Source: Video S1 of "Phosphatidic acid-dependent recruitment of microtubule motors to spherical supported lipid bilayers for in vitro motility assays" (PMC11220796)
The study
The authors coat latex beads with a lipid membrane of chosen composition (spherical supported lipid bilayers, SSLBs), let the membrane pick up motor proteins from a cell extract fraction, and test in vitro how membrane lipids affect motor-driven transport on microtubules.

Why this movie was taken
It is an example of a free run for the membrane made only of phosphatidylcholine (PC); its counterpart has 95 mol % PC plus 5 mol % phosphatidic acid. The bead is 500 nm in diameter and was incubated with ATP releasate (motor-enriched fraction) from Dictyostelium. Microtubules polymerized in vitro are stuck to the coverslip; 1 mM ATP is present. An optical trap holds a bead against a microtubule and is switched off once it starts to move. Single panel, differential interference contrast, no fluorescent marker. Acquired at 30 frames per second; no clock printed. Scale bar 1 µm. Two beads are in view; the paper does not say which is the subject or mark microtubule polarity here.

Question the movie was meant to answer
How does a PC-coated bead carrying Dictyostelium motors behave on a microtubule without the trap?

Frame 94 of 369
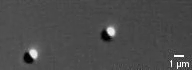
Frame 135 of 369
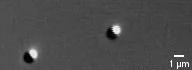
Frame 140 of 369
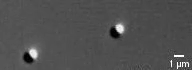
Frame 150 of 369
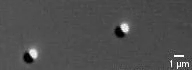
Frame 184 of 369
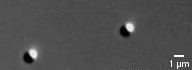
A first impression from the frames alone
Sideways rocking comes before each restart; the one stop without it does not restart. Seen: in the first stop the bead is nearly motionless, begins rocking across its course at about frame 117 and sets off about 0.3 s later. In the creeping phase it begins to rock at about frame 172 before edging on. In the second long stop it rocks widely before restarting near frame 257. In the last halt it stays tight and does not restart before the movie ends. Inference: a tight state with several attachments (extra motors, opposing motors or glass contact) must loosen before the pulling motor can move the bead. Lateral fluctuation would then be a readout of engaged attachments and could predict escape. The sample is very small, and smooth running with little sway (frames 140-150) shows that loose attachment is not required for movement.

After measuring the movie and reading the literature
Bead swings sideways in some stops
A motor-driven bead alternates between being held tightly and swinging sideways by up to a third of a micrometre, but across four films swinging preceded a restart only about as often as not, so it is not shown to predict when the bead will go.

What is untested comes first: no film shows motors or microtubules, so neither the attachments nor their release as a cause of restart can be tested here.

A membrane-coated bead carrying Dictyostelium motors runs about 7.6 µm with several stops. The first reader saw it rock sideways before each restart, and stay tight in the one stop it never left.

The rocking is real in this one bead. In the first stop the sideways spread rises from 6 to 28 nm about 0.3 s before departure; in the slow creep from 6 to 39 nm; in the long stop it is 83 nm, with 13 nm along the track. A stuck neighbour stays at 1-6 nm and both halves of the image agree. Both restarts from full stops (2 of 2) follow rocking. But in the long stop the loosening comes with a 240 nm backward slip at entry, and the bead then swings for 1.3 s without building up. It also speeds up from tight creep near frames 163 and 195. In the last halt it creeps 150 nm forward and back while held tight.

Does spread forecast restart? Restarts were picked by a fixed rule in all four films. Against all slow frames, the main film gives 3/3 (p 0.00-0.01) at two settings and 3/4 (p 0.19-0.24) at two others. The final quiet halt supplies much of that contrast: without it the count is 2/4 to 3/4 with p 0.17-0.52. At one setting the sister film with the same motor source gives 2/2 (p 0.04), though only 10-16 nm; one rat-motor film gives 7/7 (p 0.04, not held at other settings); the other gives 3/10 (p 0.88). Together 14 of 23 onsets lie above their film's median (8/16 to 14/23 over settings). That neither supports a general rule nor excludes a tendency in some beads. My earlier, firmer rejection rested on a hand-made list and is withdrawn.

The simplest account is a Brownian bead on changing attachments: their number or length sets how far it swings, and engagement of a driving motor sets when it goes. Glass contact, a locked motor or opposing motors could each make the tight state.

The paper's free-run plots (Figs 2A, 3A, S1A) show only motion along the track, and the keyword search found nothing on sideways motion. PMC12937800 already links pause mobility to motor engagement and finds less mobile pauses longer, in cells. What is left is a small reconstituted example, best seen in the slip and loosening at frame 211.

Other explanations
1. A multi-attachment brake must loosen before restart (first reader). For: 2/2 restarts from full stops in the main film; above-median onsets in mmc3 and mmc5. Against: 3/10 in mmc4; creep accelerations near 163 and 195; rocking for 1.3 s before the long-stop restart; total 14/23. As a general rule about 12%; as a weak tendency in some beads about 30%; as the cause of the stop 1 restart about 40%.
2. The tight final halt is a different, near-permanent state (glass contact, locked motor, obstacle or microtubule end), which produces the apparent contrast. For: the effect weakens when it is excluded; poly-lysine glass; the neighbour sticks near frame 40. Against simple glass sticking: 150 nm forward and back. About 35% for the last halt.
3. Opposing motors in a tug of war. For: the forward and back creep; known for vesicles (PMC10662051). No direct test. About 25%.
4. The microtubule itself swings. For: mainly sideways motion. Against: microtubules are stuck to poly-lysine. About 15%.
5. Tracking, interlace or focus artefact. Combing is visible at frame 258, but lobes agree and the stuck bead is quiet. Under 3%. In mmc3 the 10-16 nm values are near tracking noise plus drift.

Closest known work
Nearest: PMC12937800 (opened, passages). Vesicle pauses in cells are microtubule-bound, confined jiggling; pause diffusivity rises with run speed; lower motor engagement gives longer, less mobile pauses. Same: mobility in a pause read as motor engagement, less mobile pauses last longer. Differs: per-cell averages in cells, no per-event timing.
PMC10662051 (opened, passages): vesicles with purified motors run and pause; changes in the few engaged motors end pauses. No sideways motion in passages read.
PMC5482975 (opened, passages): off-axis moves of about 80 nm linked to obstacles, in cells.
PMC3088656 (opened, passages): simulated thermal motion of a spherical cargo loads its motors.
PMC5638882 (opened, passages): rotation during a reversal put down to weakened tension as motors rearrange; cites Gu 2012 on rotation at pauses, not found and not read.
PMC6904222 (abstract only): resisting kinesins come off sooner.
Left as new: the sideways record of one reconstituted bead, with its slip-and-loosen event.

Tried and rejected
My first draft said the rule was refuted, resting on seven hand-listed accelerations (p 0.81). Rule-based onsets do not bear that out, so that verdict was withdrawn. I had also called mmc3 free of any rise; its onsets are 2/2 above median, though small, and the slow phase at frames 140-158 has 18 nm, not 10 nm. Frame-wise AUC for restart within 10 frames: main 0.78 or 0.45, mmc3 0.84 or 0.69, mmc4 0.25 or 0.27, mmc5 0.30 or 0.19 by stop definition; the mmc5 AUC disagrees with its 7/7 onset count. The eight setting-by-metric runs are not independent and are uncorrected for multiple testing. No build-up before frame 257. Drift, focus and display checked. S1 or S2 identity unresolved.

